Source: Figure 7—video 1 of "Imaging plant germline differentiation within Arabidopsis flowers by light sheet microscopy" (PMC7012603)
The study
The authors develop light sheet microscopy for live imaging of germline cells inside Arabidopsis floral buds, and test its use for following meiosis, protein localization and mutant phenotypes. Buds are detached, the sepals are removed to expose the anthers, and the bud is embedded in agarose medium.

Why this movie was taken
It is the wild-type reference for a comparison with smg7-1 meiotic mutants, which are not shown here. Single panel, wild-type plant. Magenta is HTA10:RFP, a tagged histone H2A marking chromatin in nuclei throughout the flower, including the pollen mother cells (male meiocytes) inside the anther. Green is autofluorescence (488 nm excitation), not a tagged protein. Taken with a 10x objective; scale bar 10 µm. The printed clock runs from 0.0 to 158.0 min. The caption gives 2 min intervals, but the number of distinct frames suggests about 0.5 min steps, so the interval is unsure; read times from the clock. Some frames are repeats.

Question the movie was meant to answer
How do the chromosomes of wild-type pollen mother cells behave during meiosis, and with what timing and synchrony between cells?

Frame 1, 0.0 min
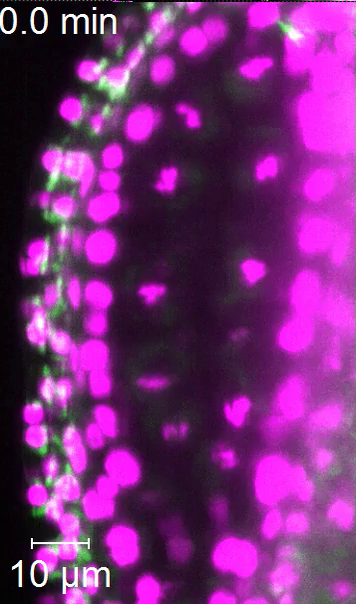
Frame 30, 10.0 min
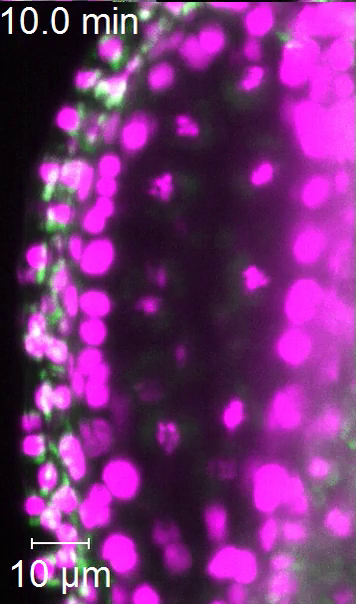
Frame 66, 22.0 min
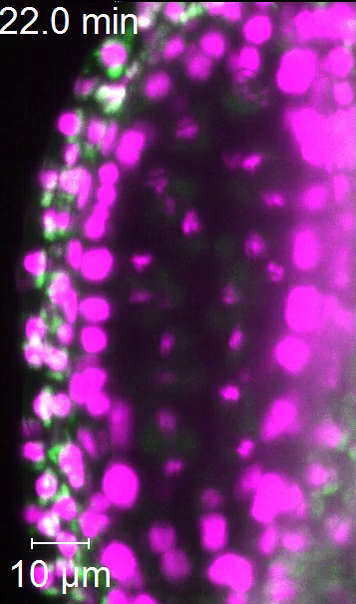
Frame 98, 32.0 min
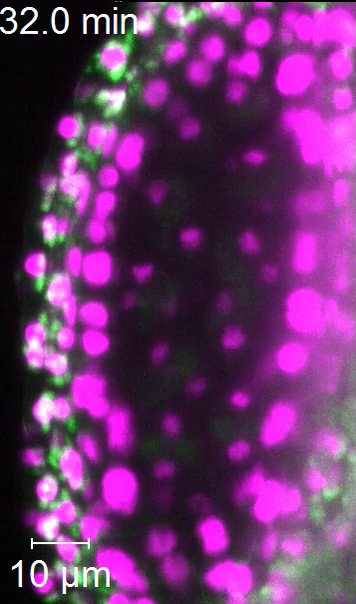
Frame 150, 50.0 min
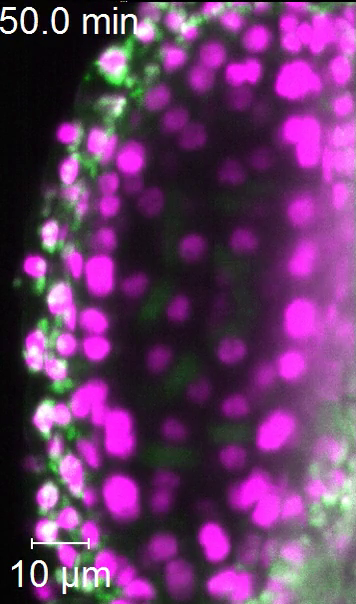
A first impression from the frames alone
Organelle-like band starts as two patches either side of the spindle axis and closes into a bar only after anaphase I. Seen: weak autofluorescence flanks the axis between the separated homologue sets at about 22-30 min, leaving a weaker gap, then becomes a continuous bar across the axis by 40-44 min. Known: plants with simultaneous cytokinesis can form an organelle band between the two meiosis I nuclei. Inference: the central spindle may exclude organelles from the midzone, so band closure would report spindle disassembly. That would make autofluorescence a label-free clock for the end of meiosis I.

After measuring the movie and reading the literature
Organelle band sometimes fills its centre last
In 3 of 5 measured pollen mother cells in one living Arabidopsis pollen sac, the faintly glowing organelle band that forms between the two new nuclei after the first meiotic division was dimmer in the middle for about 10 to 20 minutes before becoming a continuous bar; the cause was not imaged.

The mechanism cannot be tested here: the movie has no tubulin signal, no z-stack and no drug treatment, and the three other movies opened show chromatin only. What can be tested is whether a central gap exists.

After meiosis I, Arabidopsis pollen mother cells build no wall; organelles collect as a band between the two nuclei and later keep the meiosis II spindles apart (established). In 3 of 5 measured cells, all in one pollen sac, this band is dimmer in the middle before becoming a continuous bar. In the named cell the green signal already forms lobes beside the chromosomes at 10-18 min, before they separate. The midzone is nearly level at 22 min. A dip then opens near the internuclear axis, reaches 36-37% of the lower flank at 28 and 32 min, and is gone by 42-46 min. Centre brightness falls from 24 to 17 and rises to 34, while flanks vary between 23 and 30 and red shows no matching dip. The lower-right cell dips by up to 27% and closes at 40-42 min, but lies beside bright tapetum. An oblique cell dips by 27-29% at 24-28 min and closes by 46-48 min.

Several results go the other way. A fourth cell condenses into a bar without a resolved dip. A fifth is erratic, with a 25% dip at 44 min, when the others have closed or nearly closed. In the named cell, total midzone green also falls by about a quarter and recovers, so depth or focus may contribute. The movie is probably a partial maximum projection.

The first reader's account must be narrowed: the patches precede chromosome separation, the gap opens before it closes in the best cell, and it is not seen in every cell. As a single-cell clock for the end of meiosis I it is not supported.

The most likely explanation is that organelles lie around the spindle and reach the centre last because remaining central microtubules occupy it. That is borrowed from tubulin imaging and from exclusion of an organelle-band protein from meiosis II spindles. It is inference, and the level stage at 22 min sits badly with it.

The source paper names the organellar band as a staging landmark and shows patches at anaphase I and bars at telophase I in Figure 1C, without describing the transition. The nearest opened work, electron microscopy of Tinantia, reports the same order in fixed cells. What remains is a live, timed Arabidopsis case of a known kind of movement. Brownfield 2015, the key Arabidopsis paper, was not opened.

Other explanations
1. Projection, section or focus effect, about 25%. Supplementary file 1 lists a partial maximum projection with no deconvolution for video 11, which by counting is probably this movie. For: total midzone green in A dips with the gap; absent in C, erratic in E. Against: three cells with different axes close within 40-48 min, while the separation of their chromatin sets from 24 to 48 min stays within 46-51 px (A), 49-57 (B) and 44-52 (D). A collar cut through its middle also looks like two patches, so this partly overlaps the main reading.
2. Exclusion by something other than microtubules (actin, ER, vesicle-rich midzone), about 5%; the movie cannot tell.
3. Organelles of neighbouring cells above or below, about 5%. Against: in A both patches can be followed with the chromatin sets of one cell from metaphase to bar. No z-stack to exclude it.
4. Codec or chroma artefact, about 3%. Against: the valley is not on the 16 px grid lines drawn in a check and red does not dip there.
5. Light-sheet shadow, about 2%. Against: the gap follows the internuclear axis in vertical and oblique cells; shadows should share one direction (inference).

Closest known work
Nearest: PMC6579867 (opened), Tinantia erecta, fixed TEM. Organelles lie in the equatorial zone, group in triangles, and move into the space vacated by chromosomes in anaphase/telophase I. Same order (beside the chromosomes first, midzone later); differs in species, successive cytokinesis and lack of live timing. What is left as new: a live, minute-scale sequence in 3 of 5 Arabidopsis cells, including a dip that opens after a nearly level stage in one cell.
PMC5486550 (opened), review: lists Arabidopsis (citing Brownfield 2015) as neutral chondriokinesis equatorial in telophase; no central gap in passages read.
PMC9640475 (opened), review: organelle band at the end of telophase I in simultaneous cytokinesis; no gap in passages read.
PMC6559805 (opened), live Arabidopsis tubulin: phragmoplast-like central array after meiosis I; organelle band not described in passages read.
PMC5853252 (opened): longJASc-GFP excluded from the spindle region in meiosis II.
PMC12589714 (opened): band as barrier in meiosis II; actin invades the middle zone in jas mutants.
Brownfield et al. 2015 (Organelles maintain spindle position in plant meiosis): not opened; not returned by my searches. It may show stages of band formation.

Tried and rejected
A first dip measure with fixed flank windows gave spurious 0.15-0.2 values for off-centre single peaks (cell D late); replaced by a true local-valley measure. Nuclear tracks in A after 54 min jump to another nucleus and were not used. Codec-grid, red bleed-through and shadow explanations were checked and not favoured. Other cells near the right tapetum were viewed but are too blurred to score. A general loss of green is not the cause: mean green in the sac rises slightly. The other movies opened have no green channel.

